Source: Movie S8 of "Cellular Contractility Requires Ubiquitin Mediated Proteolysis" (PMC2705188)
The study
The authors use time-lapse microscopy of cultured cells to study cell contractions and how microtubules, the RhoA pathway and protein degradation bear on them.

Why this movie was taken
It tests the ubiquitin pathway genetically instead of with a drug. The cells are Balb/c 3T3-derived mouse fibroblasts: A31N-wt (wild type) and A31N-ts20, whose ubiquitin-activating enzyme (E1) is inactivated at the restrictive temperature of 39.5°C but not at 34°C. Nocodazole depolymerises microtubules. Images are greyscale transmitted light, apparently phase contrast; no fluorescent marker is described. Four labelled clips, apparently shown one after another: A, A31N-wt at 39.5°C, no drug; B, A31N-wt at 39.5°C with nocodazole; C, A31N-ts20 at 34°C with nocodazole; D, A31N-ts20 at 39.5°C with nocodazole. A clock in minutes is printed; it probably restarts with each clip. Frame interval and scale are not given.

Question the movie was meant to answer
How do the shape and behaviour of cells around mitosis compare between the two cell lines, with and without nocodazole, at the two temperatures?

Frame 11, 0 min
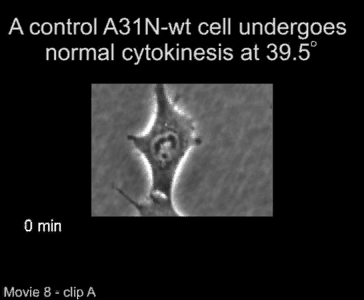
This wild-type A31N fibroblast is still spread and adherent, in interphase or perhaps just entering prophase. Its edges bow inward between anchored, drawn-out processes, as expected when actomyosin pulls against adhesions. The nucleus keeps a distinct outline around dark, curved bodies, probably nucleoli, though condensing chromatin could look similar in transmitted light. There is no rounding, metaphase plate or furrow yet.

In animal cells generally, mitotic entry loosens adhesions and stiffens the cortex, so the cell rounds while microtubules build a spindle. Once the chromosomes are attached, the anaphase-promoting complex tags securin and cyclin B with ubiquitin for the proteasome. Chromatids then separate, Cdk1 activity falls, and spindle microtubules help confine active RhoA to the equator, where myosin II drives the furrow. E1 activates the ubiquitin that this pathway depends on.

The experiment can therefore separate two controls on contraction: nocodazole removes the microtubules that position it and should hold cells in mitosis through the spindle checkpoint, while heat inactivates E1 in ts20 cells only. This drug-free clip has functional E1 and intact microtubules at 39.5°C, so it tests whether heat alone disturbs division. A single frame cannot yet answer that.

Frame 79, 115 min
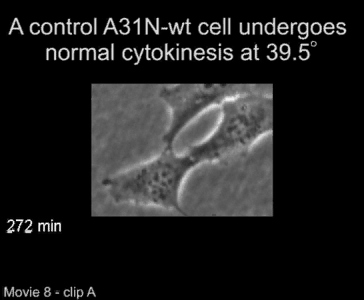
The wild-type cell has completed division, and its two daughters are now spread in interphase. It kept an intact nucleus through 88 min on the printed clock, so the dark bodies seen at 0 min were more likely nucleoli than condensing chromatin. By 136 min it had rounded and entered anaphase or telophase, with two separated chromatin masses and a single furrow starting between them. That furrow implies spindle microtubules were directing RhoA and myosin II to the equator, and chromatid separation implies ubiquitin-dependent securin destruction.

By 184 min the daughters had flattened again, one pushing out a broad ruffling edge, probably through Rac-driven actin assembly as adhesions re-formed. Spreading then slowed. Their nuclei contain many small dark bodies, unlike the few large ones in the neighbour, probably nucleoli still fusing in early G1. The daughters still touch at a narrow neck, so final abscission cannot be judged. In this cell, 39.5°C alone did not block mitosis or furrowing.

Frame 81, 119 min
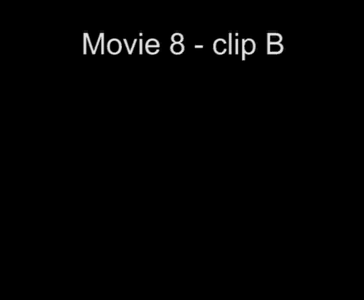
No cell is visible here: the drug-free wild-type clip has ended and the title card for clip B follows, so the daughters' disappearance is not a biological event. They were last seen at 272 min on the printed clock, spread and still touching at their narrow neck, which leaves abscission unresolved.

Clip B keeps the same wild-type cells, with working E1, at 39.5°C but removes their microtubules with nocodazole. In other mammalian cells, unattached kinetochores then keep the anaphase-promoting complex inhibited, so cells stay rounded. Rodent cells often slip out after some hours as cyclin B is slowly degraded. Microtubule loss also releases GEF-H1, which activates RhoA. If cortical contraction is switched on at mitotic exit without a spindle to position it, it should probably be misplaced or unstable rather than form one equatorial furrow. The coming frames must test that.

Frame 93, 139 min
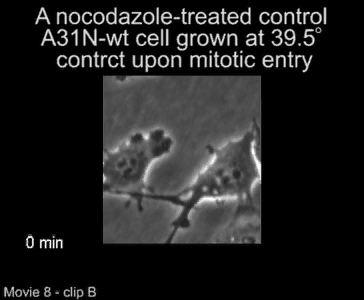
Both wild-type cells at the start of clip B are still adherent and in interphase, or at most approaching mitosis: each keeps a spread body with several discrete dark bodies, probably nucleoli, and neither has rounded. The right-hand cell's edges bow inward between anchored corners and thin processes, so actomyosin is probably pulling against adhesions that still hold. Its neighbour carries a cluster of dark lobes along one margin. These could be blebs, where pressure from a contractile cortex pushes the membrane out, as RhoA activation through released GEF-H1 would favour, but thick ruffles or retracting edge would look similar in one frame.

The clock has restarted, and the time since nocodazole addition is not given, so these shapes cannot be credited to the drug. The caption places contraction at mitotic entry, earlier than the mitotic exit I had proposed. Telling these apart needs rounding and nuclear breakdown to be timed against contraction.

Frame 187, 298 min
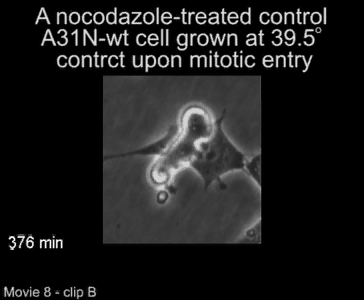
The wild-type cell has lost adhesion and entered prolonged, unstable cortical contraction instead of dividing. It was still spread, with dark nuclear bodies, at 64 min on the printed clock; by 72 min it was a compact sphere. That sphere was misshapen by 80–88 min, two-pronged at 96 min and throwing out long lobes by 104 min. It became a two-lobed dumbbell at 312 min and a longer, irregularly lobed body by 376 min. The changing lobes and axis suggest that actomyosin squeezes shifting cortical regions and pushes cytoplasm between them, probably because no spindle confines RhoA to one equator.

Contraction followed rounding by only about 8–30 min, with no long quiet arrest between them. That supports the caption's mitotic-entry timing over my late-exit proposal, although chromosomes cannot be resolved. Continued reshaping for nearly five hours argues against simple apoptotic collapse, despite a small detached body nearby.

The neighbour stays flat with visible nucleoli, so nocodazole alone does not trigger this in every cell; cell-cycle state probably matters. Its persistent dark, flat lobes now look more like ruffles or adherent protrusions than blebs.

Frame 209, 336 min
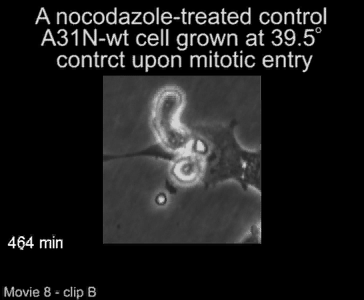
The wild-type cell keeps contracting without dividing, and its constrictions now prove reversible. By 392 min on the printed clock it had pinched into several lobes. One notch still remained at 416 min, but by 424 min the necks had opened into one elongated body, and by 432 min a fresh neck had formed near one end. By 448 min that neck had relaxed and another had closed at the opposite end. At 464 min a long, bent lobe joins a round one, with a small bulge beside their junction.

Actomyosin probably tightens in one cortical region, raises pressure and drives cytoplasm into softer regions, then relaxes as contraction builds elsewhere. In other cells, microtubule loss can produce such oscillations through RhoA and myosin II. Here that remains an inference, but necks that open, form or change ends within about 8–16 min do not behave like a stable furrow.

Reshaping has lasted about six and a half hours since rounding, which further weakens simple apoptosis. Whether the cell is still in mitosis or has slipped out remains unresolved. The neighbour stays spread beneath it, moving only its edges.

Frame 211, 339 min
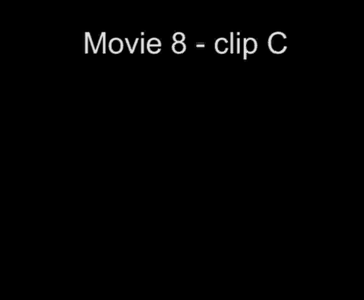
No cell is visible here: clip B has ended and clip C's title card follows. The wild-type cell was last seen still lobed and undivided at 464 min on the printed clock, so whether it later respread, died or stopped contracting is unknown.

Clip C moves to ts20 cells in nocodazole at 34°C, where their E1 should still activate ubiquitin. If the mutant line is otherwise normal, a cell entering mitosis should round and contract much as the wild-type cell did, though the cooler temperature could slow it. Failure to contract would point to a background difference in the line or to partly weakened E1.

Clip C therefore sets the baseline for clip D. C against D changes temperature within one line, while B against D changes the line at one temperature. Only a difference in both comparisons would fit E1 loss specifically, and one cell per condition would remain thin evidence.

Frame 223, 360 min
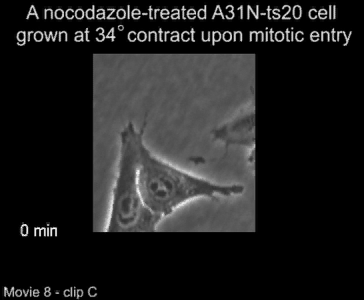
The ts20 cells begin clip C in interphase, still spread and adherent, with no mitotic contraction under way. The central cell keeps a sharply outlined nucleus with three large, compact nucleoli. Because nucleoli normally disassemble as the nuclear envelope breaks down, their loss should mark mitotic entry here and help time it against contraction. The neighbour pressed along its flank also has an intact nucleus with large nucleoli.

Both cells have smooth, inward-bowed edges between anchored tips, so actomyosin is probably pulling against firm adhesions, much as in the wild-type cells before rounding. At 34°C the ts20 line therefore shows no obvious defect in spreading or attachment, though one frame says nothing about E1 activity. The central cell still has a long, tapered process. Fibroblasts often lose such elongation without microtubules, so the drug may be recent, or adhesions and actin may be holding the shape; the time of addition is not given.

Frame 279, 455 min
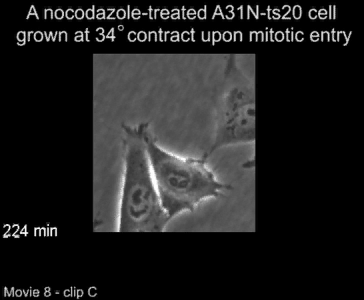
The central ts20 cell has remained adherent through 224 min on the printed clock, but it is losing its elongation and may now be approaching mitosis. Its tapered process broadened into a ruffling tip within the first 40 to 72 min, then drew out into a taper again by 160 min before pulling in. The early shortening would fit loss of microtubule support, but this re-extension makes it look more like ordinary tip remodelling by actin protrusion and actomyosin retraction, so it says little about when the drug was added.

By 224 min the cell is more compact, with short spikes between scalloped edges, probably adhesions and retraction fibres holding as the margin draws in. Its nuclear outline and nucleoli, crisp through 184 min, have become fainter. The neighbour's remain sharp, so this is not a general focus change. Early prophase is possible, but local thickening could blur them too. There is no rounding or cycling constriction yet.

The neighbour stays in interphase, while a third cell has spread in and touched the central cell with a thin process, so protrusion continues at 34°C in nocodazole.

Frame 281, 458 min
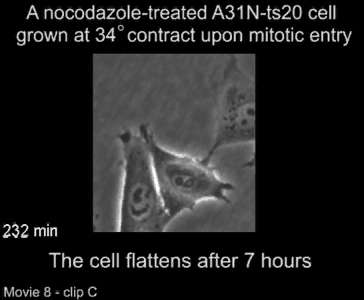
The central ts20 cell is still adherent and has not begun mitotic contraction at 232 min on the printed clock. Two rounded nucleoli remain distinct, so nuclear envelope breakdown has probably not happened. The nuclear rim is still hard to trace, which keeps early prophase possible, but the persisting nucleoli make my earlier reading of fading toward prophase less secure.

Over these 8 min the cell reorganised mainly its free tip, where thin spikes gave way to a thicker fork. Actin there is probably rebuilding protrusions around adhesions while actomyosin keeps the edge between them bowed inward. The neighbour likewise remodelled its tip into two separate dark tufts while its nucleus stayed intact, so this edge activity is not specific to mitotic entry. It also shows that local protrusion continues in nocodazole.

The new caption says the cell flattens after 7 hours, but neither contraction nor reflattening has been seen yet; its starting point is not stated.

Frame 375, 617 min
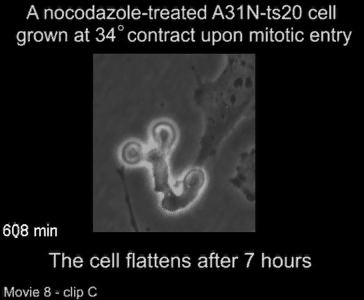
The ts20 cell has entered mitosis-like rounding and, hours later, unstable cortical contraction. It kept visible nucleoli until about 256 min on the printed clock, domed up at 264 min and was a smooth sphere by 280–296 min, with a dark, granular centre, probably condensed chromatin. Rounding so soon makes prophase at 224–232 min more plausible, although the nucleoli lasted to the eve of rounding.

The cell stayed compact, at most turning ovoid, through 424 min. A bulge broke out at 432 min, a distinct lobe followed at 440 min, and from then on it threw out changing lobes, with several on a bent body by 608 min. Rounding and lobing are thus separated by roughly two and a half to three hours, so my support for contraction starting at mitotic entry was too general. Cyclin B loss need not be the trigger: in NIH3T3 cells of the same study, arrest with nondegradable cyclin B did not prevent lobing once nocodazole removed the spindle. Another slow change feeding RhoA and myosin II, or slower progression at 34°C, could explain the lag.

So the ts20 line can contract when E1 should work. Apoptosis is not excluded, and reflattening has not occurred. A nearby cell stays spread with its nucleoli, again suggesting cell-cycle dependence.

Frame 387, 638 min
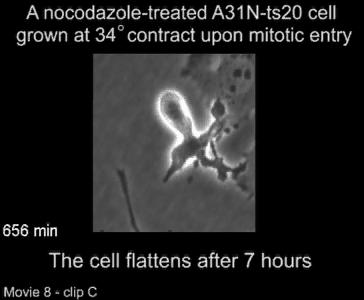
The ts20 cell is beginning to re-adhere while part of its cortex is still contracting. At 616 min on the printed clock it had several lobes and arms, and by 624 min it had drawn these into a compact mass with one thin process already leading away from the neighbour. From 632 min it put out flat, dark processes, including some along the neighbour's margin. By 656 min these held a thin, branched body, though one thick, rounded lobe had just been pushed out of it, so flattening is only partial.

Falling Cdk1 activity is probably letting focal adhesions and Rac-driven protrusion return as RhoA–myosin II tension subsides, which would mean exit from mitosis without division. No re-formed nucleus is visible to confirm this. Where the processes overlap the neighbour, some may belong to it.

New attachment makes apoptosis less likely. It comes about six hours after rounding (256–280 min), so the caption's seven hours fit a count from rounding rather than from the first lobing (432–440 min).

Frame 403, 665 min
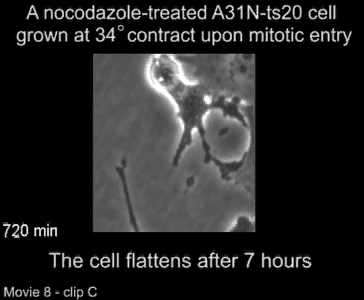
The ts20 cell is holding new adhesions while its body still alternates between spreading and contracting, so recovery is gradual and reversible. At 664 min on the printed clock it pushed its rounded lobe out further, probably by actomyosin pressure, then shortened it by 680 min. Between 688 and 696 min the lobe broadened into a thinner, granular body with small ruffles at its tip, closer to an adherent fibroblast. By 712 min the body had widened toward the base of the processes, but a blunt lobe was forming again, and at 720 min this is thick and rounded.

The lower process and the arched ones beside the neighbour persist throughout, branching and remodelling. Adhesion and protrusion have therefore probably returned before RhoA–myosin II activity has fully settled, as would fit a slow fall in Cdk1 activity. The dark granules could be organelles or chromatin; no nuclear outline or nucleoli confirm mitotic exit. There is still no division, and continued protrusion further argues against apoptosis.

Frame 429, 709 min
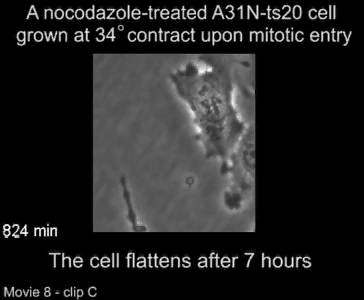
The ts20 cell has now stopped its large contractions and spread as a single undivided cell, probably having slipped out of mitosis. Its thick lobe, still rounded at 720 min on the printed clock, had flattened by 736 min, and no large lobe returned through 824 min, so recovery is no longer reversing as it did earlier. The body then advanced into the bare patch framed by its arched processes, closing it mostly between 776 and 808 min, though the neighbour's margin may have helped. Small ruffles and spikes persist at the edges, so actin protrusion and adhesion now outweigh cortical RhoA–myosin II tension.

Clustered dark bodies at the cell's centre, sharper since 736 min, could be nucleoli in a re-forming, irregular nucleus, as is common after slippage without a spindle. No nuclear rim is clear, however, and granules remain possible.

Sustained respreading makes apoptosis unlikely. With E1 expected to work at 34°C, slow cyclin B destruction could explain this exit; clip D will test whether contraction and recovery need E1.

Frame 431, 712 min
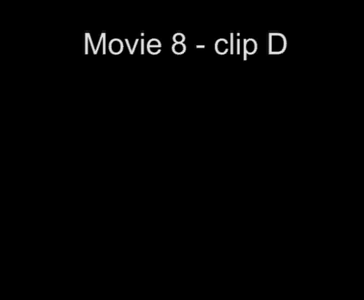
No cell is visible here: clip C has ended and clip D's title card follows. The ts20 cell was last seen at 824 min on the printed clock, spread and undivided, so whether it re-formed a nucleus and stayed in interphase is unknown.

Clip D should keep ts20 cells in nocodazole but at 39.5°C, where E1 is inactivated. If unstable contraction needs ubiquitin-dependent removal of an inhibitor, a cell should round and stay a quiet sphere. Cyclin B is a weak candidate for that inhibitor, because NIH3T3 cells of the same study that carry nondegradable cyclin B still throw out lobes once nocodazole removes their spindle. Something between ubiquitin and RhoA is likelier. If microtubule loss alone is enough, lobing should appear as in clips B and C. Re-adhesion would suggest that exit can proceed with little E1 activity.

Rounding must be seen first: E1 loss can also stop cells before mitosis, and a flat cell that never contracts would then say nothing about mitotic contractility.

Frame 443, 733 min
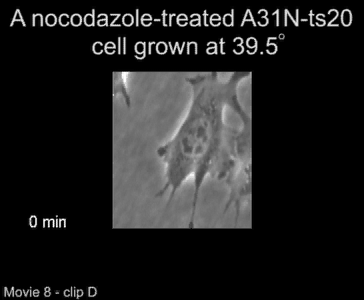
The ts20 cell begins clip D in interphase, spread and adherent, so the test of E1 loss on mitotic contraction has not started. Its nucleus keeps a pale, visible rim around several large, irregular dark bodies, most likely nucleoli, which argues that the nuclear envelope is intact. As before, loss of the rim and nucleoli should help mark mitotic entry.

Actomyosin is probably pulling against firm adhesions here too: the margins bow inward between anchored tips, and several thin processes taper from one end, one of them long with a knob at its tip. Spreading and attachment therefore look much as they did at 34°C, with no obvious heat damage. This does not show that E1 is still working, because stable adhesions and already-made proteins could persist after it fails, and the time at 39.5°C is not given. The long process likewise could be a remnant from before the microtubules were lost. Neighbouring cells overlap one flank, so some of that margin may be theirs.

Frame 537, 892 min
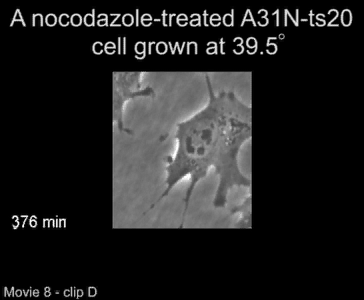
The ts20 cell has stayed in interphase and adherent through 376 min on the printed clock, so E1 loss has still not been tested against mitotic contraction. Its three main nucleoli keep almost the same arrangement, with crisper outlines, inside a nucleus whose pale rim is still partly traceable, arguing against envelope breakdown. The cell could have started far from mitosis, or failing E1 could be delaying entry by stabilising cell-cycle inhibitors; one cell cannot separate these.

Its periphery continues to remodel. The straight flank beside the nucleus developed anchored corners with inward-bowed edges by 312–376 min, probably as actomyosin pulled against adhesions. One lower process thickened by 184 min, then thinned into a long strand by 312 min, suggesting a tip left attached as the margin drew in. A knob beside the flank became a ring-like remnant, probably shed cytoplasm.

The broad growth away from that flank may belong to an overlapping neighbour. None of this resembles mitotic lobing.

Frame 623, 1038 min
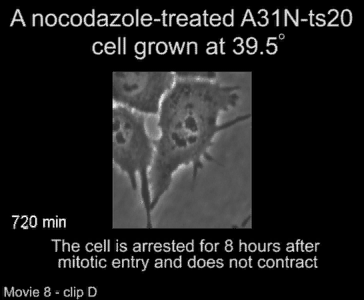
The ts20 cell is still in interphase at 720 min on the printed clock, actively reshaping and drawing close to its neighbours rather than rounding. Its large nucleoli have shifted and clustered but remain distinct, and the nuclear rim was especially clear at 552 min, so envelope breakdown has probably not occurred.

Between 376 and 488 min the cell exchanged its long lower processes for many short spikes and thick tufts, as actin protruded locally and actomyosin bowed in the edges between adhesions. The broad extension I thought might be a neighbour's was probably its own, since it was gathered into one body by 488 min. From 552 min the cell elongated, and the gap to the adjacent cells mostly closed by 720 min. Spreading and protrusion thus persist for 12 hours on this clock, arguing against general heat toxicity.

The caption's eight-hour arrest without contraction probably describes what follows, since clip C's caption also preceded rounding. Nothing seen so far is mitotic arrest, so E1's role in contraction remains untested.

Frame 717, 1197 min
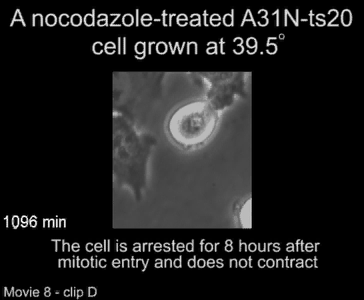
The ts20 cell has finally entered mitosis and is holding there as a largely smooth, undivided body, so E1 loss is now being tested. At 784 min on the printed clock it was drawing in between branched processes but still had nucleoli. By 792 min it had rounded, with dark, irregular central material, probably condensed chromatin. It then reeled in its remaining processes; the last, shortened to a knob by 840–856 min, was absorbed by about 880 min, so it was not a contractile lobe.

The cell has stayed compact for five hours. Its ovoid or teardrop shapes suggest weak tension changes or local attachment rather than cycling constriction. The clip C cell bulged about two and a half to three hours after rounding, so this quiet period is already longer, despite the warmer temperature. Blocked ubiquitin should hold cyclin B high, but that alone need not silence the cortex: NIH3T3 cells of the same study with nondegradable cyclin B still lobed in nocodazole. Probably another ubiquitin-dependent step is needed to keep RhoA active.

A second ts20 cell, partly out of view, rounded at about 872–896 min, and lobes beside it came and went from about 896 to 976 min. It therefore seems to have contracted in the same conditions, so the block is not uniform, perhaps because some E1 activity remained. The eight-hour arrest is not yet complete.

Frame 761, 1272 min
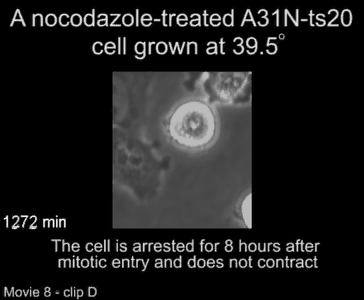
The ts20 cell remains arrested as one rounded, undivided body, now eight hours after rounding (792 to 1272 min on the printed clock), with no furrow, large lobe or re-adhesion. Its centre stays dark and granular, compatible with condensed chromatin. The wild-type cell lobed within about 30 min of rounding, and the 34°C ts20 cell about two and a half to three hours after it. Both comparisons therefore fit a need for E1, with one followed cell per condition and the contracting second cell as a counterexample. Stable cyclin B explains the lasting arrest better than the quiet cortex. In hamster cells of the same study that lack neddylation, active RhoA restored lobing, so E1 may likewise act upstream of RhoA, perhaps through neddylated cullin ligases.

The cortex is not inert: it shifts between round, ovoid and slightly pointed shapes, with tiny marginal bumps. At 1240 min the point faces mostly open space, so my attachment explanation is insufficient; weak tension fluctuations probably contribute. The second cell now shows only a smooth, rounded edge in view, so its lobing may have ceased.

Neighbours keep extending and withdrawing ruffles, one tuft present at 1152–1160 min and gone by 1176 min, so actin dynamics persist at this temperature in nocodazole.

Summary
Times are each clip's printed clock. With microtubules and E1 intact at 39.5°C, the wild-type cell kept its nucleus through 88 min, was a sphere at 128 min, furrowed once between separated chromatin masses by 136 min, and had two spread daughters by 184 min. In nocodazole, probably because no spindle confined RhoA–myosin II, the wild-type cell rounded between 64 and 72 min, was lobing by 96–104 min and was still reshaping, undivided, at 464 min. The ts20 cell at 34°C rounded between 256 and 280 min, stayed compact through 424 min, lobed from 432–440 min, began re-adhering at 624–632 min and stayed spread from 736 to 824 min, probably having slipped out of mitosis. The ts20 cell at 39.5°C remained in interphase for about 13 hours, rounded between 784 and 792 min, and was still one unlobed body at 1272 min. Stable cyclin B probably explains its lasting arrest, but not its quiet cortex: in NIH3T3 cells of the same study, nondegradable cyclin B did not prevent lobing in nocodazole. Active RhoA restored lobing in that study's neddylation-deficient cells, so an E1-dependent step upstream of RhoA is likelier.

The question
Partly answered. The drug-free wild-type cell divided (clip A, 128–184 min). In nocodazole, wild-type at 39.5°C and ts20 at 34°C contracted violently (clip B, 80–464 min; clip C, 432–720 min), whereas the followed ts20 cell at 39.5°C stayed rounded without large lobes for eight hours (clip D, 792–1272 min). Neither heat alone nor the mutant line alone prevented contraction, so the pattern fits a need for E1. It rests on one followed cell per condition, without drug-free ts20 controls, E1 measurements or a mitotic marker. A second, partly visible ts20 cell in clip D seems to have put out and withdrawn lobes between about 896 and 976 min, so the block was not uniform. Clip D ended before showing whether contraction in the followed cell was abolished or only delayed.

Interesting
1. The 34°C ts20 cell lobed about two and a half to three hours after rounding, whereas the wild-type cell lobed within about 30 min. The lag is clear, but its cause is not: cool temperature, partly weakened E1 or cell-to-cell variation could all contribute. Time rounding to first lobe in many cells of both lines at 34°C, with a RhoA sensor.

2. Wild-type necks opened and re-formed within about 8–16 min (416–448 min). Cortical RhoA may be self-exciting when no spindle anchors it. I am confident of the reversibility, less so of the mechanism. Image RhoA and myosin II at short intervals, then inhibit ROCK or deplete GEF-H1.

3. A second ts20 cell in clip D apparently lobed soon after rounding, while the followed cell did not. Loss of contractility may depend on how completely E1 has failed. I am moderately confident, since most of the cell is out of view. Measure ubiquitin conjugates in single cells alongside lobing, and express active RhoA in quiet cells: lobing would place E1 upstream of RhoA.

